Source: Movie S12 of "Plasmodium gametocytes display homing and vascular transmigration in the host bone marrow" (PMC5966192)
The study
The authors use the rodent malaria parasite Plasmodium berghei to study where gametocytes, the stage passed on to mosquitoes, are found in the living host and how they behave there. They film organs such as bone marrow, spleen and liver by intravital fluorescence microscopy. The gametocytes are inside red blood cells.

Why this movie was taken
It is one of a set of recordings describing gametocyte behaviour in different tissue compartments, here the spleen of an anaesthetised UBC-GFP mouse. The mouse expresses GFP in all tissues (green); the parasites express mCherry (red). Labels in the frames: IV, vasculature; P, parenchyma (tissue outside the vessels). Single panel, 512 by 512 pixels. The printed clock runs from 0.0 to 39.4 s over 198 frames, about 0.2 s apart. The scale bar is probably 20 µm, as in the related movies. The animal is alive, so the tissue itself may shift.

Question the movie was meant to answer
Where are the gametocytes relative to the vessels and the parenchyma, and how does each behave over time?

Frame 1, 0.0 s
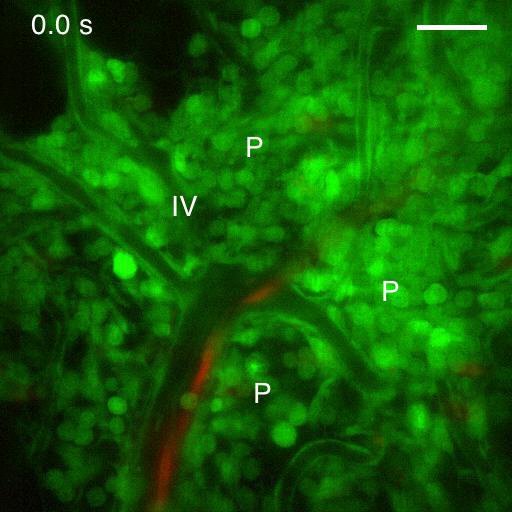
The spleen filters blood through an open circulation: red cells leave terminal arterioles, percolate through a meshwork of reticular cells and macrophages, and re-enter the blood through venous channels. Stiff or parasitised cells risk being held back or engulfed there. In a mouse expressing GFP throughout, nucleated stromal and immune cells outline the parenchyma, while the lumen stays dark, probably because plasma and mature erythrocytes contribute little GFP. The parasites carry mCherry inside red cells, so the movie can test whether each gametocyte is carried by flow, adheres to the vessel wall, or sits among parenchymal cells, and whether it moves.

At the start, the parenchyma is densely packed with rounded GFP-positive cells, probably mostly leukocytes, around a branched vessel with thin fluorescent walls. The strongest mCherry signal lies in this lumen as streaks aligned with the vessel axis. If the bar is 20 µm, they run about 15–30 µm, longer than a mouse red cell, so these are probably infected cells smeared by fast flow during exposure, although several cells in file could look similar. A rounded, weakly GFP-positive cell beside them is not smeared, which suggests that it is slow or attached. Fainter mCherry patches in the parenchyma may be retained or out-of-focus parasites; only time will show.

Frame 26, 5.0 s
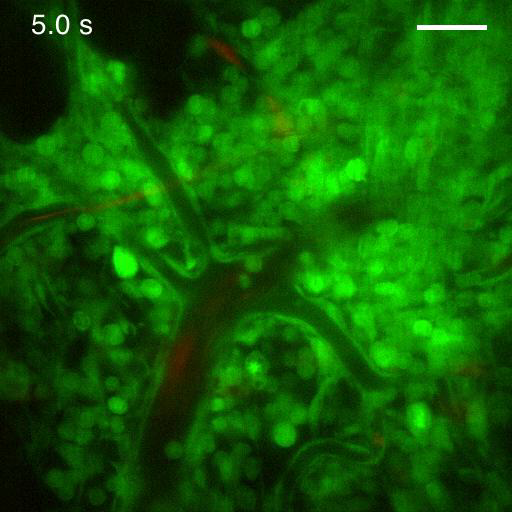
The spleen is draining blood through this vessel, and most infected red cells are carried with it. mCherry streaks in the main lumen change at every look, and none persists for a second. Streaks also appear briefly in smaller vessels away from the trunk, so several channels carry parasites. At 1.6 s one infected cell appears as a compact oval of about 6–8 µm at the branch point; it is absent 0.2 s before and after, so it passes and does not adhere. In a side vessel, a compact infected cell at 2.4 s lies about 12 µm nearer the trunk at 2.6 s, some 60 µm/s if it is the same cell.

The weakly GFP-positive cell noted earlier is not fixed. It creeps along the trunk, away from the branches, about 14 µm in 5 s (if the bar is 20 µm), as expected of a leukocyte rolling on endothelium. Its direction suggests that the branches feed the trunk, which would make this a collecting vein. Two more small GFP-positive cells linger at the confluence.

By contrast, some faint parenchymal mCherry patches stay in place, consistent with parasites, or parasite material in phagocytes, held outside the flow.

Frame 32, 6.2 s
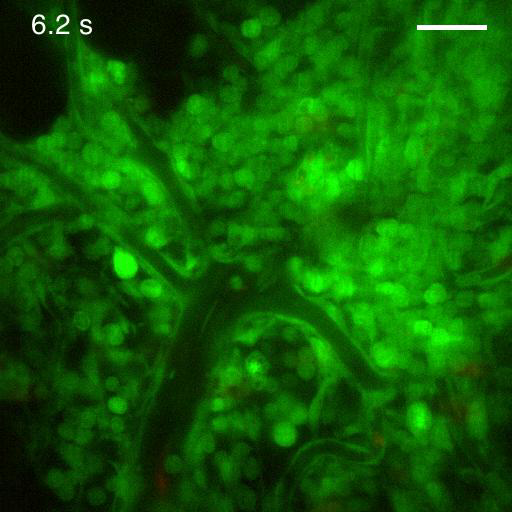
Infected red cells reach this vein intermittently, from several tributaries. The trunk carries broad mCherry streaks at 5.2 s, only traces at 5.4–5.6 s, is nearly clear at 5.8 s, and holds only a faint trace far down by 6.2 s. Compact infected cells show briefly at the confluence beside the right branch (5.6 s) and at the mouth of the left branch (5.8 s), probably less smeared because flow is slower there. The 6.0 s frame is disrupted: below its GFP gap, the luminal GFP-positive cells match neither neighbouring frame, so its intense trunk streak cannot be placed in this sequence. The fixed patches stay visible, so loss of focus is unlikely to explain the emptying.

The rolling leukocyte continues down the trunk, about 4 µm in 1.2 s. One of the two confluence cells edges toward the trunk while its neighbour holds, again supporting drainage that way.

A small mCherry spot at the bend of a narrow vessel below the right branch stays put throughout: possibly a parasite lodged or adherent there, or just outside the wall.

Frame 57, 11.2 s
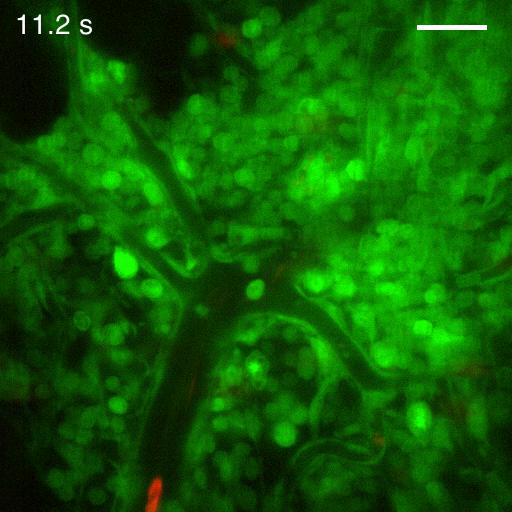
The vein keeps carrying parasitised blood in irregular surges, while leukocytes travel along its wall far more slowly. A bright GFP-positive cell enters the confluence from the upper edge beside the right branch and covers about 13 µm by 11.2 s, roughly 2.5 µm/s if the bar is 20 µm. A smaller GFP-positive cell moves toward the trunk at similar speed, whereas its neighbour barely moves. This suggests rolling leukocytes, probably making and breaking selectin bonds, alongside an arrested or perivascular one.

Infected cells show no such braking. mCherry shows in a shadowed channel above the right branch at 7.2 s, streaks run from it through the confluence at 7.4 and 7.6 s, and a compact cell lies in it at 8.4 s: probably a third, deeper tributary. A streak over 40 µm long fills the trunk at 10.2 s and is gone by 10.4 s. At 11.0 s a broad mass about 35 µm long, probably several infected cells abreast, overlies the small leukocyte without carrying it off; 0.2 s later only a streak of about 10 µm remains, far downstream.

The spot at the narrow vessel's bend and several parenchymal patches persist, strengthening the case for retention.

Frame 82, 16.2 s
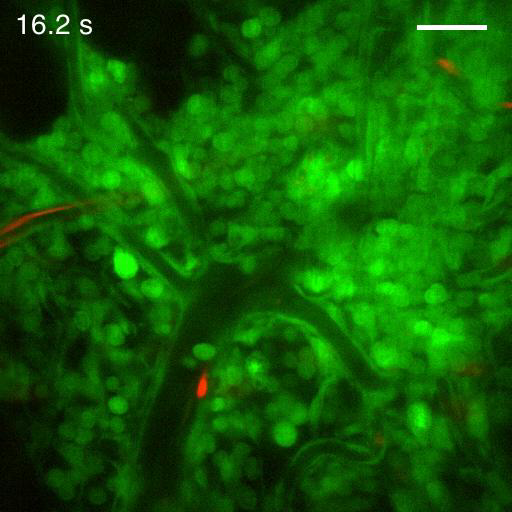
Flow still sweeps infected red cells through this vein, while GFP-positive leukocytes are probably held back by adhesion to its wall. The bright leukocyte descends from the confluence into the trunk, covering about 23 µm in 5 s (if the bar is 20 µm). It alternates near-pauses with faster steps, as expected when bonds break and re-form. The smaller one advances about 15 µm, so the bright cell catches it up; their neighbour at the upper confluence stays put.

At 16.2 s a tapered infected cell about 8 µm long sits just downstream, near the trunk wall. It was absent at 15.4 s, so it is a new arrival, probably less smeared because near-wall flow is slower. Meanwhile long mCherry streaks follow a left tributary.

The upper-parenchyma patch seen at 11.2 s is gone by 12.0 s, so it was probably passing. Two spots farther right appear at 14.6 s, vanish, then return at almost the same places: repeated traffic through one small channel, or held parasites drifting through focus. The spot at the vessel bend persists.

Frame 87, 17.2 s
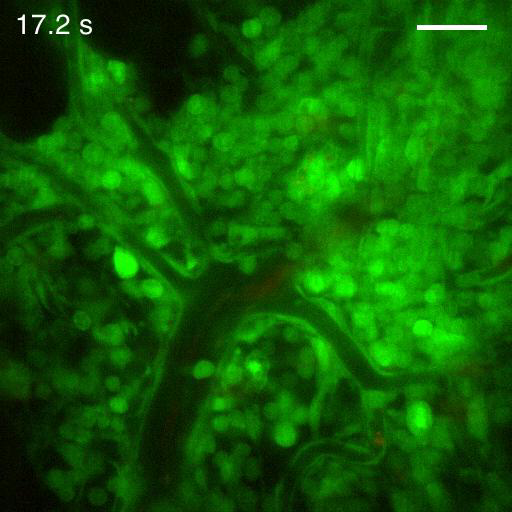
This vein still clears infected red cells within a fraction of a second, whereas its leukocytes are slowed at the wall. The tapered infected cell near the trunk wall is gone by 16.4 s, so it was not adherent; a streak then crosses the confluence and is gone by 16.6 s. The bright leukocyte advances only about 5 µm by 17.2 s (if the bar is 20 µm), the smaller one apparently against its flank, and the cell at the upper confluence stays arrested.

Faint mCherry repeatedly enters the shadowed channel above the confluence and, at 17.2 s, its mouth, supporting a third, deeper tributary.

The large mCherry mass at 17.0 s could be several infected cells close together. However, that disrupted frame shows luminal GFP-positive cells that match neither neighbouring frame, so it is out of sequence and says nothing about this moment.

The upper-right spots vanish by 16.4 s, favouring traffic, while the vessel-bend spot persists, consistent with retention.

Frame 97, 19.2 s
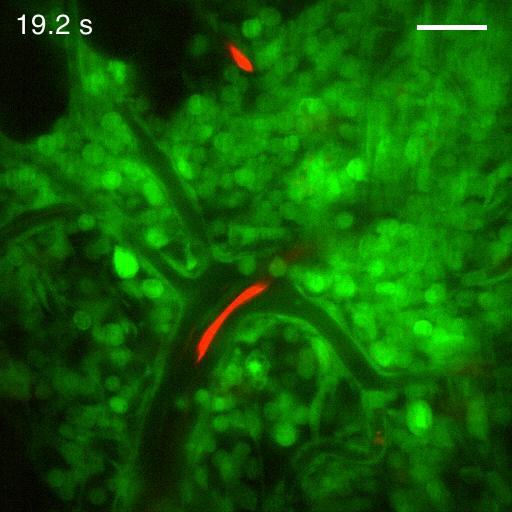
Blood flow and wall adhesion now separate two speeds in this vein. Infected red cells cross the confluence and trunk from 17.4 to 18.0 s, are gone by 18.2 s, and another appears at 19.2 s as an mCherry streak about 30 µm long, curving from the deeper tributary's mouth into the trunk. It may be one fast cell, or several in file. If the image is scanned line by line, as is likely, a cell carried along with the scan is stretched, so this length does not give a speed. Leukocytes in this frame match the sequence, so this signal, unlike that at 17.0 s, is reliable.

The bright leukocyte rolls about 7–8 µm in 2 s, and its smaller companion separates toward the lumen. Another GFP-positive cell creeps about 7 µm from the upper edge of the confluence toward the arrested one, still upstream of it. A third emerges inside the shadowed channel, strengthening the case for a slow-rolling supply from that tributary.

In the upper parenchyma, mCherry appears at 18.2 s, vanishes, then returns as a roughly 10 µm cell at 19.2 s near faint wall lines, suggesting traffic through a narrow vessel. The vessel-bend spot persists.

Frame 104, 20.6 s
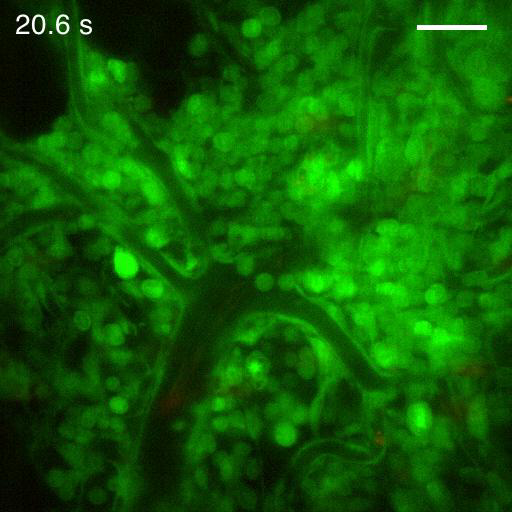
Infected red cells keep passing through this vein, while leukocytes creep along the same drainage route. The long streak is gone by 19.6 s. The streaks at 19.4 s cannot be used to track it, because in that disrupted frame the luminal GFP-positive cells again match neither neighbour. Only fainter mCherry follows: beside the leukocyte in the deeper channel at 19.6 s, across the confluence at 19.8 and 20.2 s, and down the trunk at 20.6 s. These are probably infected cells below focus or thinly smeared.

The deeper leukocyte shifts only about 3 µm toward the confluence in 1.4 s (if the bar is 20 µm). The one ahead covers about 4 µm and closes on the arrested cell, which it has not yet passed; another rounded cell emerges behind it beside the right branch by 20.4 s. The small cell in the trunk moves about 6 µm. This directional movement strengthens the case for a tributary supplying rolling cells.

The 10 µm infected cell in the upper parenchyma is gone by 19.6 s, and a narrow dark channel is clearer there at 20.6 s, supporting transit through a small vessel. An upper-right spot at 20.0 s also fades quickly, whereas the vessel-bend spot persists.

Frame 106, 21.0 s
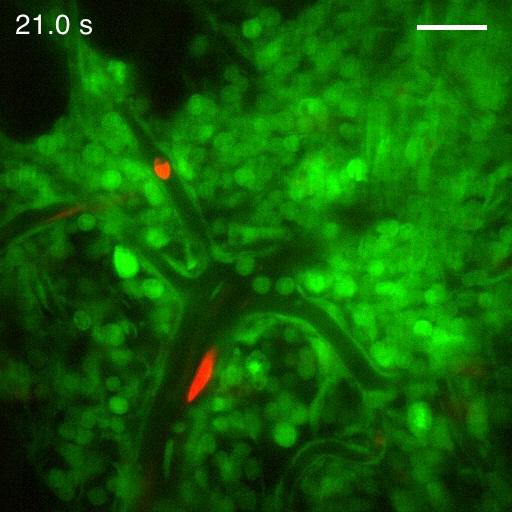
Infected red cells reach the vein through several tributaries at once, and how long each looks probably reflects the local flow. At 21.0 s an intense mCherry streak about 17 µm long (if the bar is 20 µm) runs along the trunk near one wall, so it is probably a fast-carried cell or a few in file. At the same moment a compact infected cell of about 6 µm occupies much of the narrow upper-left tributary, where none was visible at 20.6 s. It is a new arrival, probably in slower flow; adhesion cannot be judged yet. A fainter streak follows the lower left tributary. The disrupted 20.8 s frame again has mismatched luminal GFP-positive cells, so its streaks cannot be linked to these.

Thin GFP-positive streaks appear in the confluence and trunk at 21.0 s, probably leukocytes or platelets carried freely. Nearby rounded leukocytes shift only about 1 µm or less, so braking is selective. The vessel-bend spot persists.

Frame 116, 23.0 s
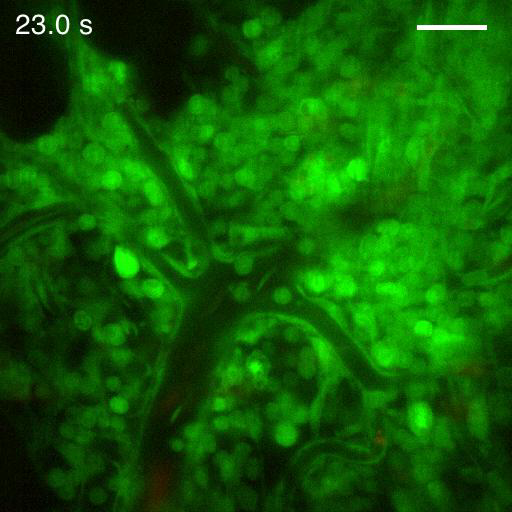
Flow clears infected red cells from every vessel where they could be followed, and now settles the open case: the compact cell in the upper-left tributary is gone by 21.2 s, as is the trunk streak, so neither adhered. A streak of about 30 µm or more, if the bar is 20 µm, fills the lower left tributary at 21.6 s and has left by 21.8 s. At 22.2 s an intense streak about 24 µm long lies in the trunk with a shorter one behind it in the confluence; both are gone by 22.4 s. At 22.8 s two more, about 25 and 11 µm, fill the upper and lower trunk, and by 23.0 s only diffuse mCherry remains. Two infected cells near the upper-right edge at 22.4 s suggest traffic through small vessels there too.

The leukocytes remain slow. The leading one rolls about 6–7 µm in 2 s, passing the arrested cell, which stays put; its follower rolls about 2–3 µm, so the gap widens. A rounded GFP-positive cell shows again in the deeper channel at 22.8–23.0 s, probably the one seen farther up it earlier. Thin GFP-positive streaks at the channel's mouth and in the trunk probably mark freely carried cells or platelets. The vessel-bend spot persists, still consistent with retention.

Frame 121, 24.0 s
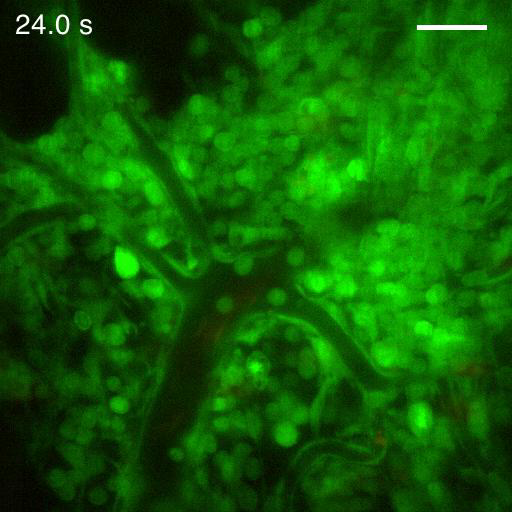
Fast bulk flow and slow wall contact still separate infected red cells from leukocytes. An intense mCherry streak about 13 µm long (if the bar is 20 µm) lies in mid-trunk at 23.6 s, absent 0.2 s before and after. To leave the visible trunk by 23.8 s it would need to travel about 30 µm downstream, or over 150 µm/s, unless it dropped out of focus. Faint mCherry then enters the upper-left tributary and spreads around the leukocytes at the confluence, probably cells passing below focus.

The leading leukocyte speeds up, rolling about 6 µm in 1 s, twice its earlier rate, while its follower moves only about 2 µm. The next arrival advances about 4 µm out of the deeper channel, confirming that this tributary supplies rolling cells. The arrested cell holds. Such differences between neighbours probably reflect individual bond strength or contact with the wall.

The disrupted 23.2 s frame again shows mismatched luminal cells, so its compact infected cell cannot be placed in sequence. The vessel-bend spot persists.

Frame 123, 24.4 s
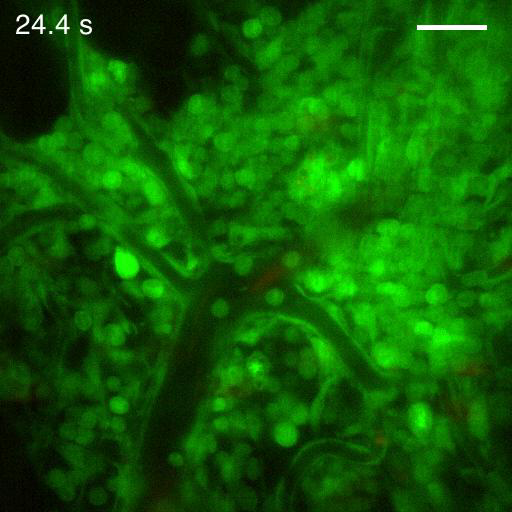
Infected red cells continue to enter this vein from the deeper tributary, between leukocytes that the wall is probably slowing. The faint mCherry across the confluence and trunk at 24.0 s largely clears, and by 24.4 s a better-defined streak, about 12 µm long (if the bar is 20 µm), lies at the tributary's mouth, aligned with drainage. It is probably a flowing cell smeared during exposure, though an elongated or slightly out-of-focus cell is possible; one appearance gives no speed.

The leading leukocyte rolls nearly 2 µm in 0.4 s and the next arrival about 1.5 µm toward the confluence, while the follower moves under 1 µm and the arrested cell holds. Their neighbours in the tissue do not shift, so this is true movement along the vessel.

The lower part of the disrupted 24.2 s frame again shows mismatched cells in the trunk. The vessel-bend spot and several parenchymal patches stay in place, still consistent with retention outside the main flow.

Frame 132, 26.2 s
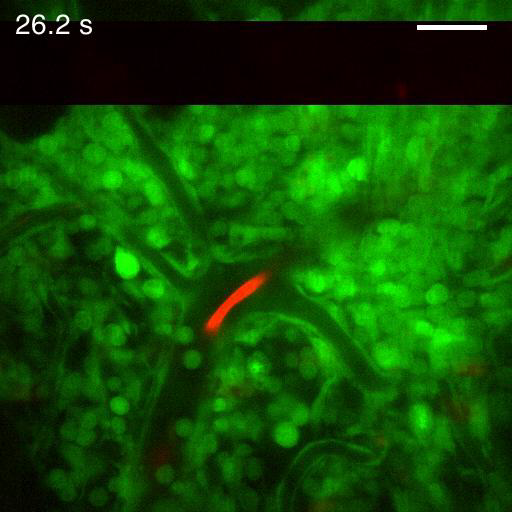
Fast flow keeps delivering infected red cells to this vein through the deeper tributary, while adhesion probably keeps its leukocytes slow. An mCherry streak shows at the tributary's mouth at 24.8 s, where none was visible at 24.6 s, so it is a new cell; it is gone by 25.0 s. Blurred mCherry then shows farther up the same channel at 25.0 s, fades by 25.2 s and returns at 25.6 s: probably successive cells below focus, not one adherent cell. At 25.4 s two bright streaks of about 13–14 µm (if the bar is 20 µm) occupy the confluence and upper trunk; by 25.6 s they are gone. A compact infected cell appears in the upper-left tributary at 25.6 s and is gone by 26.0 s, when a streak about 35 µm long lies in the trunk.

By 26.0 s the leading leukocyte has rolled about 9–10 µm, its two followers about 6–7 µm, and the arrested cell has shifted only about 1 µm. The disrupted 26.2 s frame has mismatched luminal cells, so its intense streak cannot be placed in sequence. The vessel-bend spot persists.

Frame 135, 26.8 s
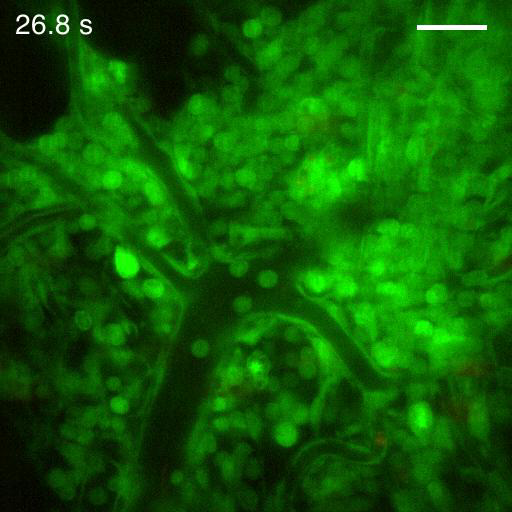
The vein clears another infected red cell within half a second, while its leukocytes continue their slow passage. At 26.4 s an mCherry streak about 17 µm long (if the bar is 20 µm) crosses the confluence between two leukocytes; by 26.8 s it is gone and the lumen is nearly free of parasites. Over the same 0.4 s the leading leukocyte rolls about 2 µm, the next 2–3 µm, and the third under 1 µm, while the arrested cell barely moves. The third cell, close to the arrested one, may be slowing on the same stretch of wall.

The disrupted 26.6 s frame again shows mismatched luminal cells, so its streaks, including one in a narrow upper vessel, cannot be placed in sequence. Its GFP gap, however, exposes fine mCherry-channel specks in a fixed cluster of bright cells, absent from an equally bright neighbour. This argues against GFP bleed-through and suggests phagocytes holding parasite material or autofluorescent pigment. The vessel-bend spot persists.

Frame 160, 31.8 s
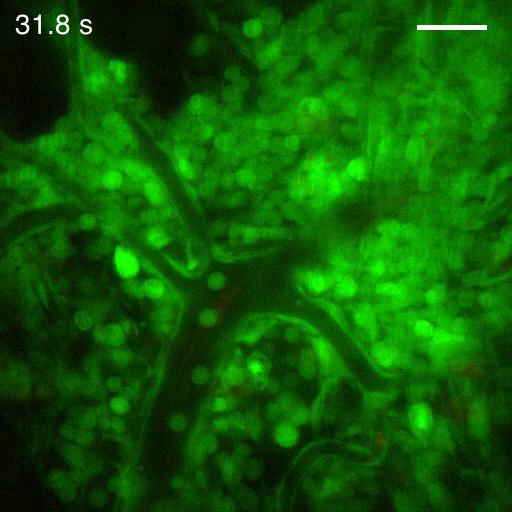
The wall's hold on the leukocytes is transient: the cell called arrested at the upper confluence has let go. It creeps less than 2 µm up to 29.2 s, then rolls about 6 µm by 31.8 s (if the bar is 20 µm), so it was held inside the vessel, not perivascular. The third cell passes it without stopping, so it was not being caught there. The leading leukocyte rolls at about 2 µm/s until 30.2 s, then at about 9 µm/s, and its follower speeds up slightly later. Faster flow or broken bonds could each explain this.

At 28.4 s about five tapered mCherry segments run in file from the deeper tributary into the trunk. They are probably separate infected cells, supporting trains of cells as the source of some longer streaks, although scanning could split one fast cell. They are gone by 28.6 s apart from a faint trace at the tributary's mouth, and the leading leukocyte does not speed up with them. Infected cells in three tributaries at 30.2 s are gone by 30.4 s, while the vessel-bend spot persists.

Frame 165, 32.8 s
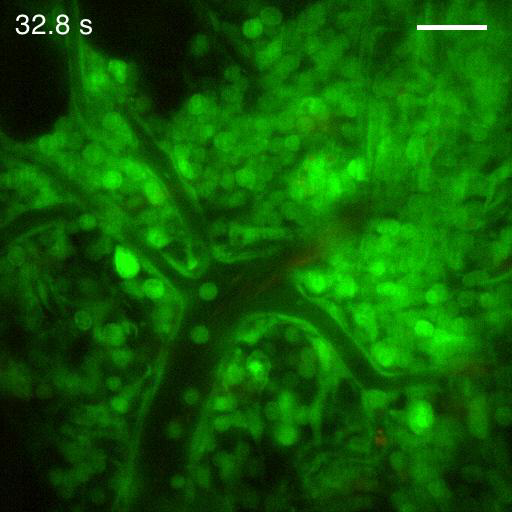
The trunk vein clears another burst of infected red cells, while leukocytes at its wall keep rolling. At 32.2 s a compact infected cell about 6–9 µm long (if the bar is 20 µm) shows sharply in the deeper tributary, with an mCherry streak ahead of it in the confluence. At 32.4 s an intense mass about 25 µm long and with an uneven outline fills part of the confluence, probably several cells close together. By 32.8 s only faint mCherry remains at the tributary's mouth. The compact cell may have joined the mass, but its identity cannot be followed.

The newly released leukocyte rolls about 4 µm in 1 s, faster than before, so its release lasts. The two ahead cover about 5–7 µm, but one farther down only about 2 µm. Such differences favour local adhesion over flow alone.

The disrupted 32.6 s frame has mismatched luminal cells, but its GFP gap again shows the fixed mCherry-channel specks. The vessel-bend spot persists even as the focus shifts.

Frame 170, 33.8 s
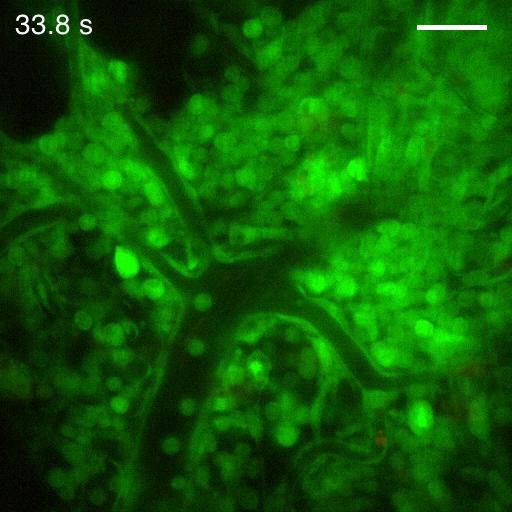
A close pass between infected red cells and leukocytes shows how strongly the wall brakes the leukocytes. At 33.4 s two mCherry streaks, about 15 and 24 µm long (if the bar is 20 µm), run along the trunk. Each is probably a smeared cell or several in file. The leukocytes in this frame match the sequence, so it can be trusted. The upper streak reaches one leukocyte, yet none jumps forward. By 33.6 s both streaks are gone. The upper one still had about 50 µm of trunk ahead, implying roughly 200 µm/s or more unless it left focus. Over the full second, four leukocytes roll only 3–5 µm and a fifth, farther downstream, does not move.

A left tributary delivers another infected cell at 33.0 s, gone by 33.2 s, and by 33.8 s the vein is almost free of parasites.

As focus shifts, paired walls outline the curved narrow vessel, placing the persistent spot at its bend. This strengthens the case for a parasite lodged in or against that vessel, though inside and outside cannot yet be separated.

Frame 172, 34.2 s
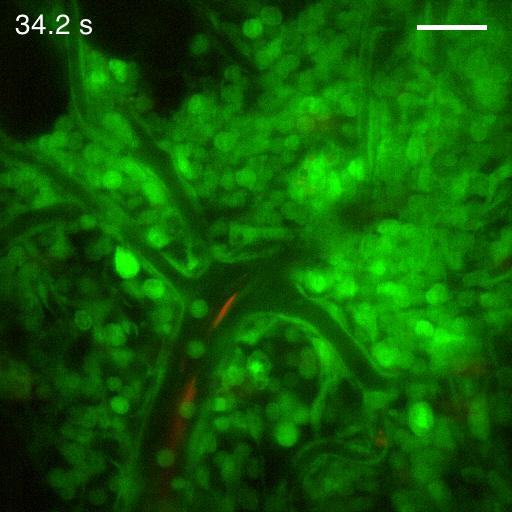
Another burst of infected red cells enters the vein, while leukocytes along its wall respond unevenly. At 34.2 s a sharp mCherry streak about 12 µm long (if the bar is 20 µm) leaves the confluence, and a broader one of about 24 µm, probably several cells or one smeared, lies in the lower trunk.

The lower streak overlaps a leukocyte that has moved only about 1 µm in 0.4 s, so the infected cells probably pass above or below it. The next leukocyte downstream covers about 4 µm, well above its recent pace, the one at the confluence about 2 µm, and the most distal none. A passing cell or faster flow might have loosened the fast one's bonds, but uneven adhesion fits better than a shared surge.

The disrupted 34.0 s frame has mismatched luminal cells, so its streak near the same place at the confluence is not evidence of adhesion. The vessel-bend spot persists through a slight focus shift.

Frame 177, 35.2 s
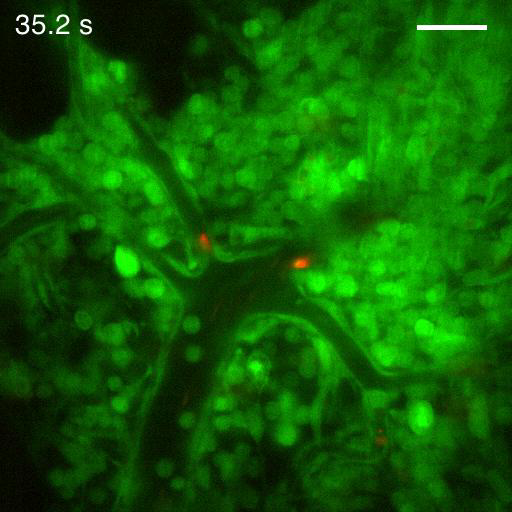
Three tributaries deliver infected red cells within 0.4 s, while the wall still sorts leukocytes into fast and slow. At 34.6 s an mCherry streak crosses the confluence and quickly fades. At 35.0 s an infected cell about 11 µm long (if the bar is 20 µm) takes its place, while another streak follows the lower left tributary; both are gone by 35.2 s. Two compact infected cells of about 6 µm then appear at the mouths of the upper-left and deeper tributaries. Both are new arrivals, probably in slower flow, and adhesion cannot be judged yet.

At 35.0 s a GFP-positive streak about 25 µm long runs beside the infected cell, absent before and after: probably a freely carried leukocyte. Wall-braked neighbours keep to sequence, covering only about 2–5 µm over the full second. The confluence cell closes on the one ahead, while the most distal stays put, again favouring local adhesion.

The vessel-bend signal persists as a main speck with a smaller satellite. The pair was already visible whenever this spot was in sharp focus, so it has not just broken up; it fits parasite fragments or pigment in a phagocyte as well as a lodged parasite.

